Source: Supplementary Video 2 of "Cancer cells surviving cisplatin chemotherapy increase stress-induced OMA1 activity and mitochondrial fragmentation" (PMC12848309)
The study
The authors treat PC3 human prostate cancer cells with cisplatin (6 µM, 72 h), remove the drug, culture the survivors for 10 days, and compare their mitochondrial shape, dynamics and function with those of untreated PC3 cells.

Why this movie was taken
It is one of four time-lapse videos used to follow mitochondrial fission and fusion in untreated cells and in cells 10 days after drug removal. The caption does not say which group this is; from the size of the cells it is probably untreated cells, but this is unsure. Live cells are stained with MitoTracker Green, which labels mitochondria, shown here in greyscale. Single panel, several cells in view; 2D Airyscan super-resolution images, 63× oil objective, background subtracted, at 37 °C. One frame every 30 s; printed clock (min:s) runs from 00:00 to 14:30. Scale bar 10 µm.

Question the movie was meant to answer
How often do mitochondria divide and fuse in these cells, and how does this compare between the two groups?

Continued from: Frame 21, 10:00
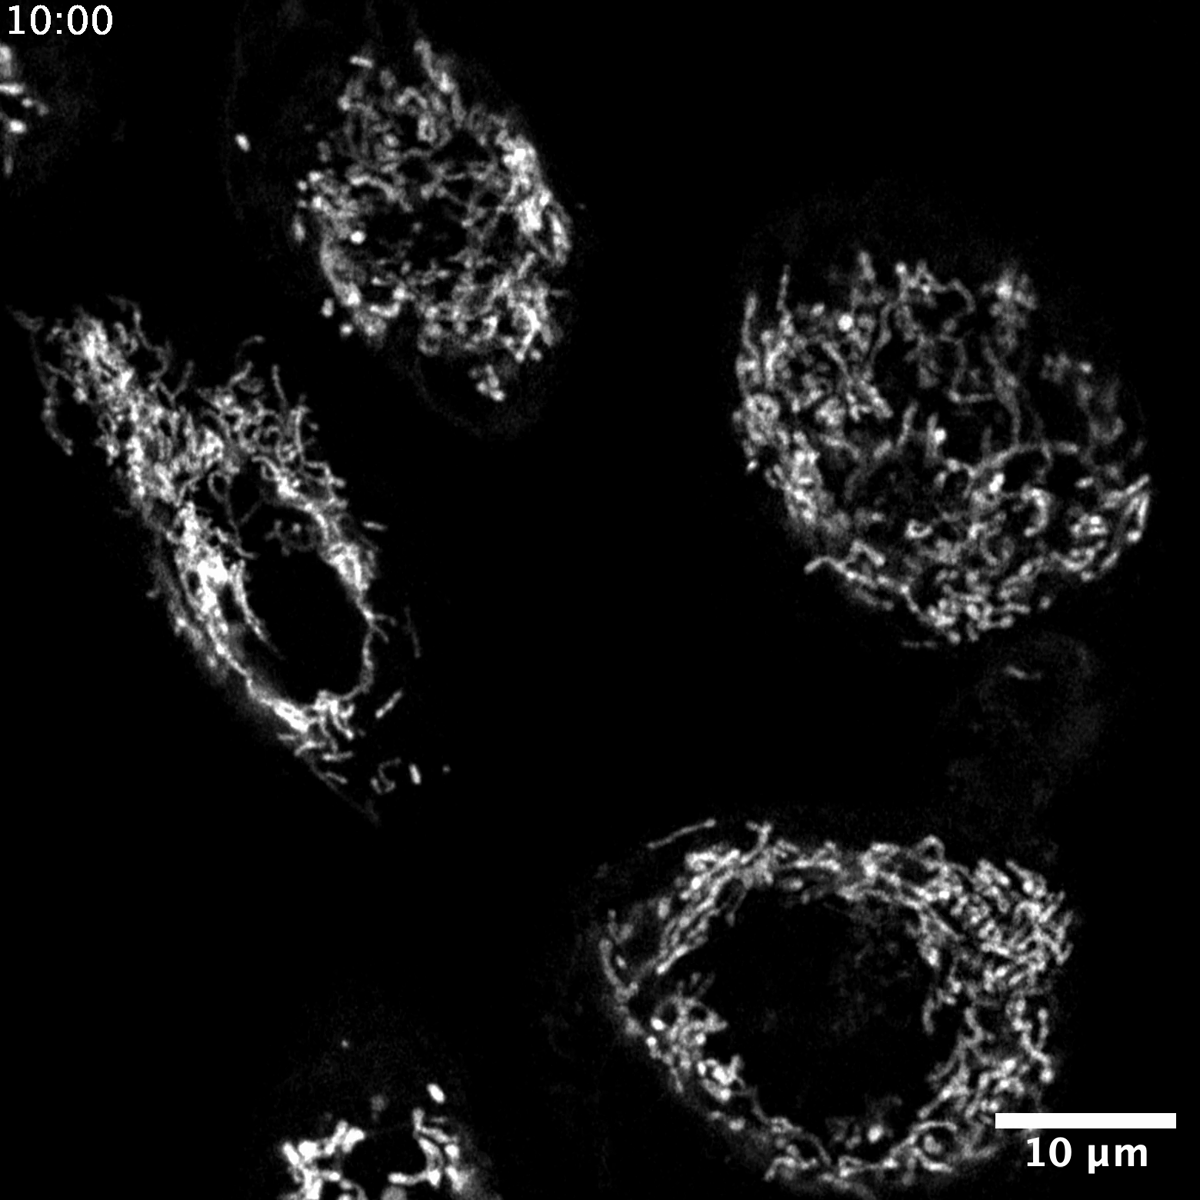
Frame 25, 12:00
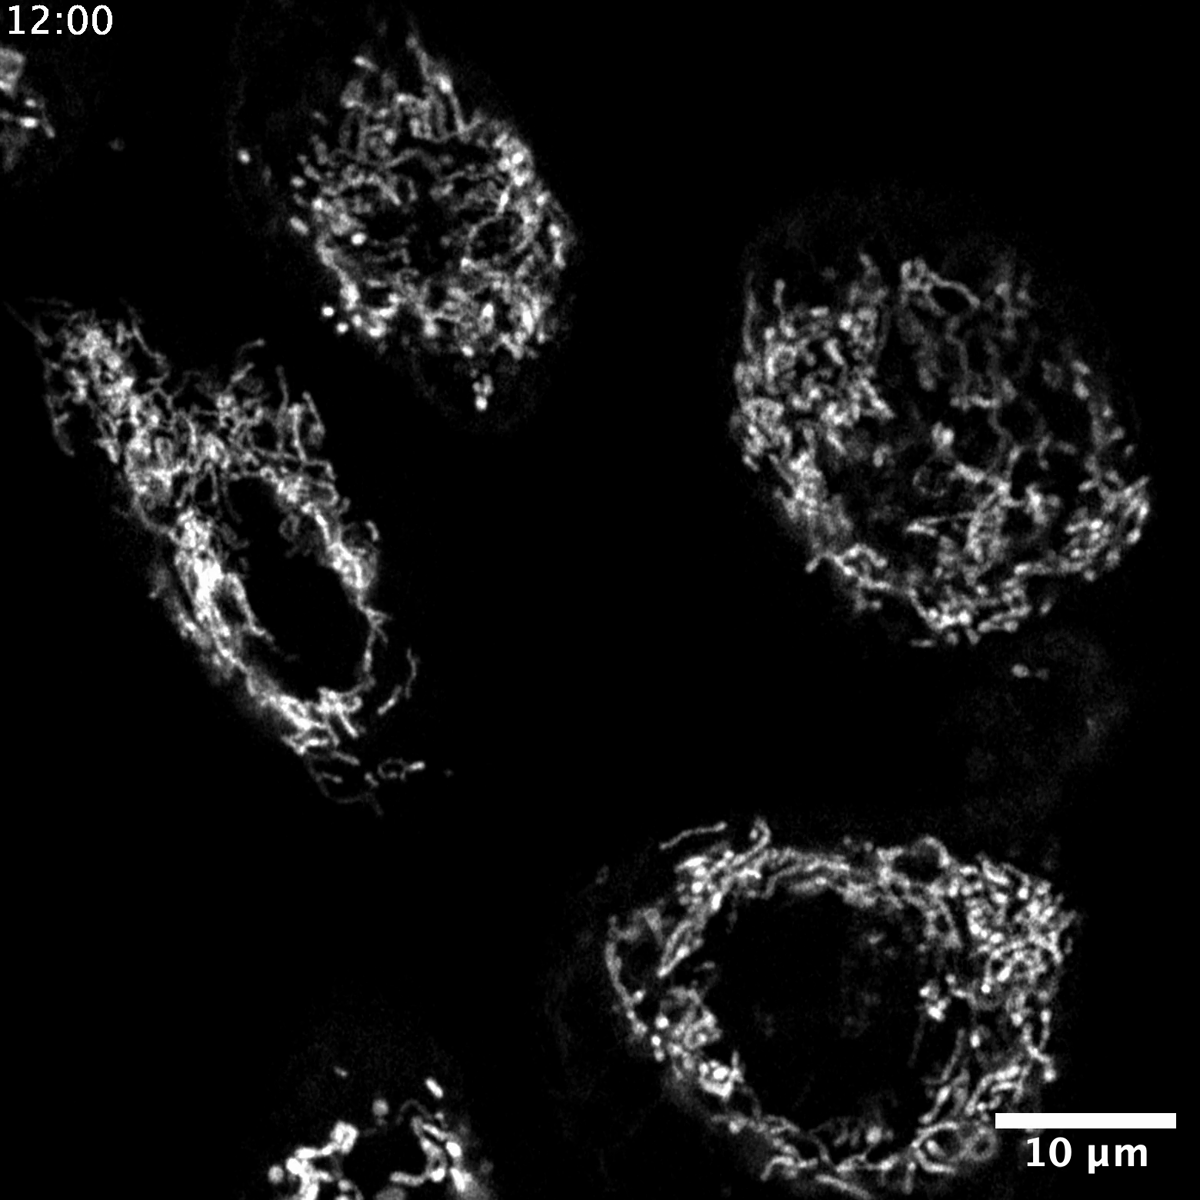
The elongated cell makes no lasting new link across the gap above its nucleus. The two thin tubules that converge there at 10:00 still meet at 10:30, then separate by 11:00: the far-side one draws back to the rim, while the one from above still hangs into the gap with a free tip at 12:00. The far-side remnant of the bridge stays curled, as expected if tubules relax once a tether or motor pull is lost.

On that cell's outer flank, a thin tubule slides about 2 µm in 30 s, so that at 12:00 its end lies beside a short rod. The two still look separate, so this is approach rather than fusion. Near the narrow end, the hairpin changes more between 11:30 and 12:00: a short stub comes free of it, a candidate fission, while its other limb swings round to meet the neighbouring rod, a candidate fusion or end-to-end contact.

The lone mitochondrion has been a short rod since one arm faded. Between 11:30 and 12:00 it turns into a bright dot with a fainter one beside it, a candidate fission, though tilting could do this. The right-hand cell's long arch breaks up into angular segments, so its branch can no longer be followed confidently. The upper cell now shows shorter pieces than at the start, by roughly a quarter.

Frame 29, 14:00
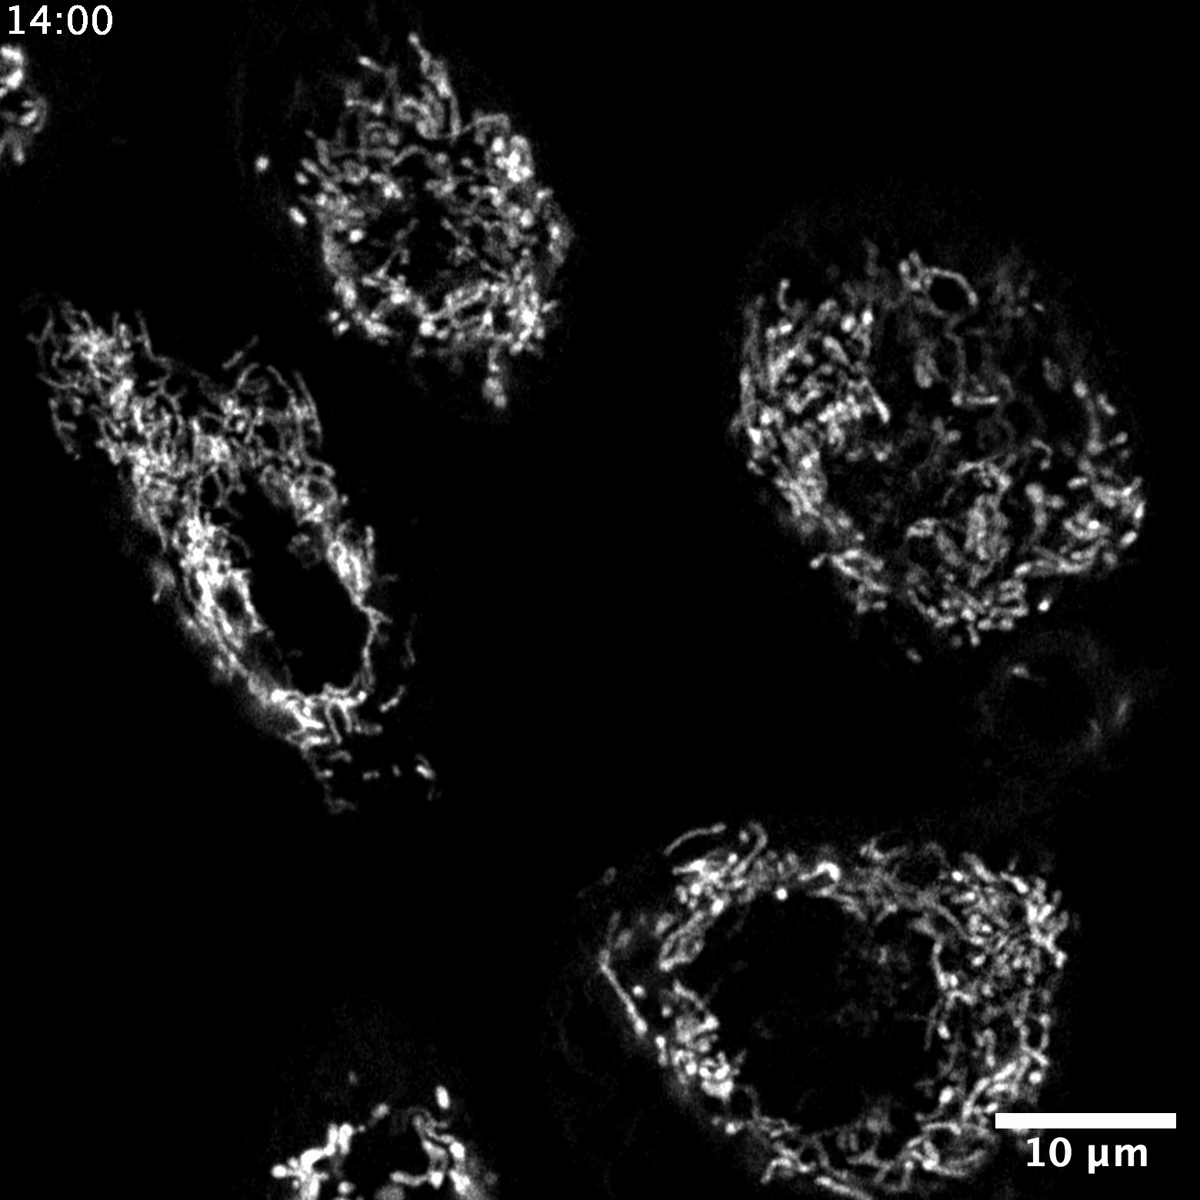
The cells keep reshaping and pulling on their mitochondria, and candidate contacts from 12:00 prove short-lived. In the elongated cell, the hairpin stays joined to the neighbouring rod at 12:30 and 13:00, stretching into a thin thread, then lets go by 13:30 and is down to short pieces by 14:00. About a minute of contact resembles the brief fusion-then-fission pairs reported in HeLa cells [PMC3359327], though end-to-end touching would look the same. The flank thread pulls back from its rod, again without sign that they had fused. The rim tubule stays connected to the cluster.

The lone mitochondrion's bright and faint dots become one tapering rod by 13:30, so tilting or a thin waist now explains the candidate fission better. The glow around it forms a ring with a dark centre, and more mitochondria brighten within it, so a rounded cell with its nucleus is probably coming into the plane.

In the large lower cell, a wavy flank tubule straightens between 13:00 and 14:00, probably under motor or cytoskeletal pull, without visibly breaking. In the right-hand cell, a tubule curls into a nearly complete loop, but its bright tip stays distinct from the faint tubule opposite, so closure is unproven. A small rod already lying free below that cell's network rounds into a dot and moves away, which is compaction and movement rather than a new cut.

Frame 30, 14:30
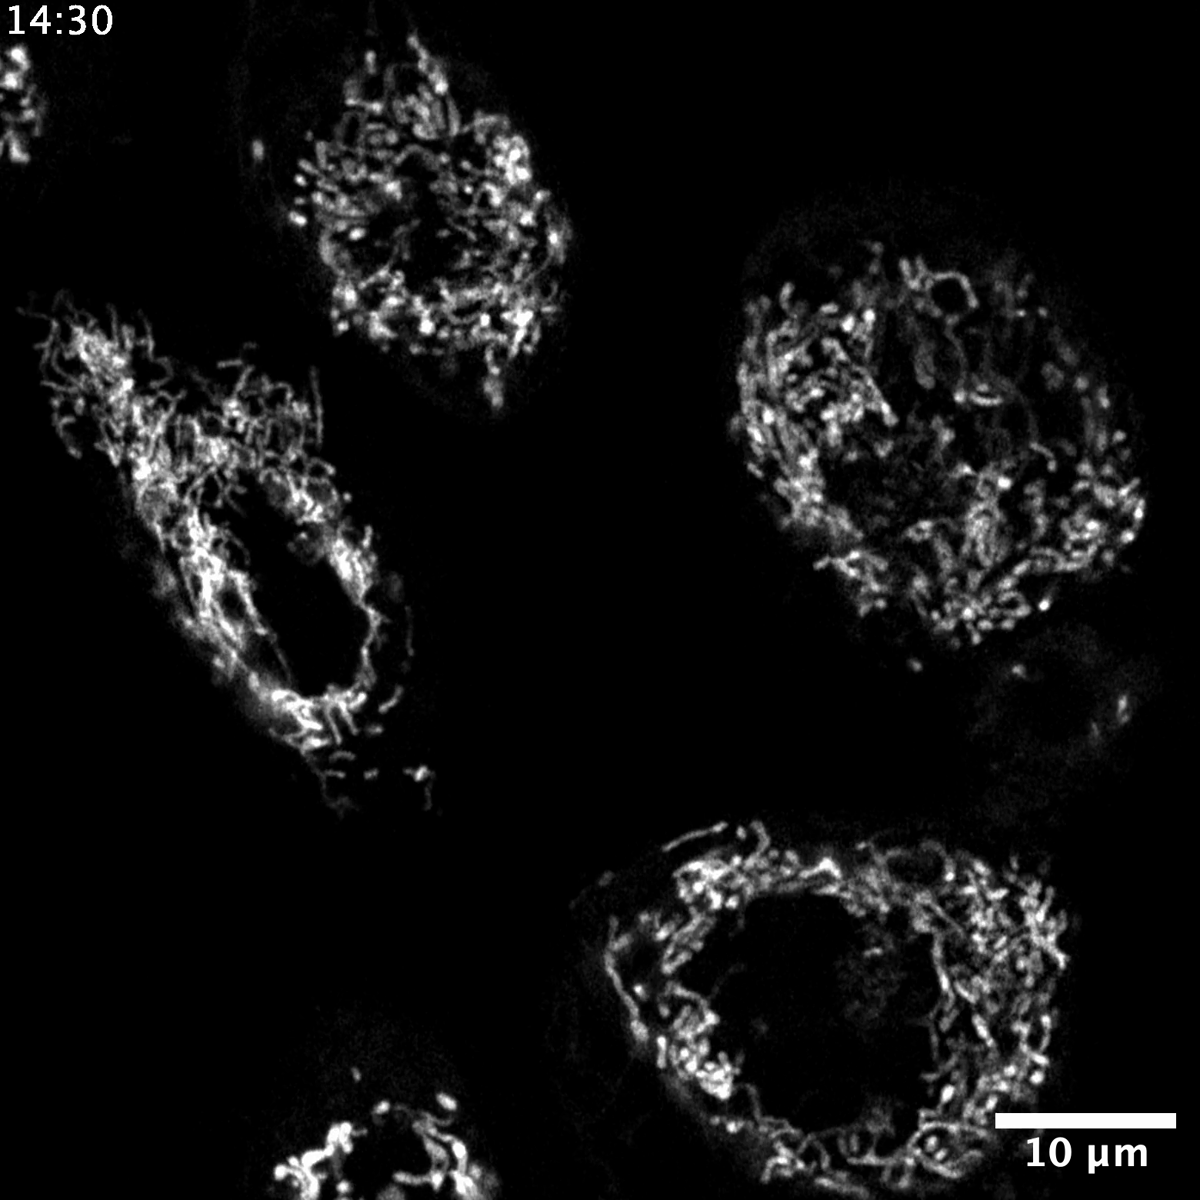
The cells end the recording still remodelling their mitochondria, but three of the four large ones now hold shorter pieces than at the start. Visible pieces are about 30% shorter in the upper and large lower cells and 15–20% shorter in the right-hand cell, while the elongated cell's are little changed. Fission outpacing fusion could do this, perhaps from light exposure, but a change of depth that cuts tubules crosswise remains possible. In the large lower cell, the outer-flank tubule that had straightened bends again without breaking, as expected when a motor or cytoskeletal pull is released.

In the elongated cell, a thin thread now runs along the nucleus toward the narrow-end cluster, across from the lasting rim link, where a faint, broken line lay 30 s earlier. This could be outgrowth and fusion, contact, or a return to focus. The slender rods projecting from the network's upper edge rearrange, probably through motor pulling.

The right-hand cell's loop persists, its bright tip still distinct from the tubule opposite, so it need not be a closed ring. Its free dot stays apart. The lone mitochondrion looks like a dot again, so tilting remains the better reading.

Remodelling is frequent but often reversible here; true fission and fusion rates, and any cisplatin effect, need tracked events and the comparison group.

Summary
These prostate cancer cells keep most of their mitochondria around the nucleus and rework them within minutes. In mammalian cells generally, motors move tubules, DRP1 cuts them, and mitofusins and OPA1 join them; none of these proteins is labelled here. MitoTracker Green shows long, branched tubules mixed with rods and dots at 00:00. The elongated cell bridges the gap above its nucleus twice: one bridge holds from about 02:00 to 05:00 and has broken by 05:30, the other holds from 06:30, thins by 09:30 and has parted by 10:00. Along one side of its nucleus, a rim tubule parts from the narrow-end cluster by 01:00, rejoins by 07:30 and stays joined to the end. A different tubule on the opposite side joins the cluster by 01:00–01:30 and loses it by 03:30. The right-hand cell holds a branched junction until 07:30, when its outer end comes free. The large lower cell bends and straightens a flank tubule without visibly breaking it. The upper, large lower and right-hand cells end with shorter pieces; the elongated cell changes little.

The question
The movie answers this partly: it shows links forming and parting, but gives no trustworthy rates. The strongest fission candidates are the rim parting at 00:30–01:00 and the two bridges breaking, at 05:00–05:30 and 09:30–10:00, each with both remnants in view. The best fusion candidates are the rim link regained by 07:30, which then holds for seven minutes, and the two bridges. Several others proved brief or explainable by tilting. One optical plane every 30 s misses quick events and confuses overlap with joining, and no label reports matrix mixing. The group is probably untreated: the four large cells' mitochondria each cover about 300–470 µm², like the cells in Supplementary Video 1, whereas Videos 3 and 4 show cells too large for the field, and PC3 cells keep enlarging for 10 days after this cisplatin treatment [PMC13158425]. Any cisplatin effect still needs tracked events in both groups.

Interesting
1. The elongated cell's bridges last about three minutes each, and the second slackens before it parts (08:00–10:00), while its rim link lasts from 07:30 to 14:30. Some contacts may be tethers and others fused tubules, or fission may be placed locally. I am moderately sure of the behaviour and unsure of the cause. Photoactivating a matrix GFP on one side would test continuity; DRP1 and ER labels would test cutting.

2. Visible mitochondrial pieces shorten by about 30% in the upper and large lower cells and 15–20% in the right-hand cell, but hardly in the elongated one. This could be mild light-induced fission, or a change in depth. The shortening is clear and dimming alone does not explain it; confidence in fission as its cause is low. Z-stacks, lower light doses and cells imaged only at the end would separate these.

3. The partial bottom cell has thicker, brighter mitochondria than its neighbours from 04:00 onward, and more of them come into view as the movie runs. It could be stressed, differently loaded with dye, or simply cut at another height. The difference is clear, its meaning is not. Three-dimensional imaging with a genetically encoded matrix marker, TMRM and a death marker would help.

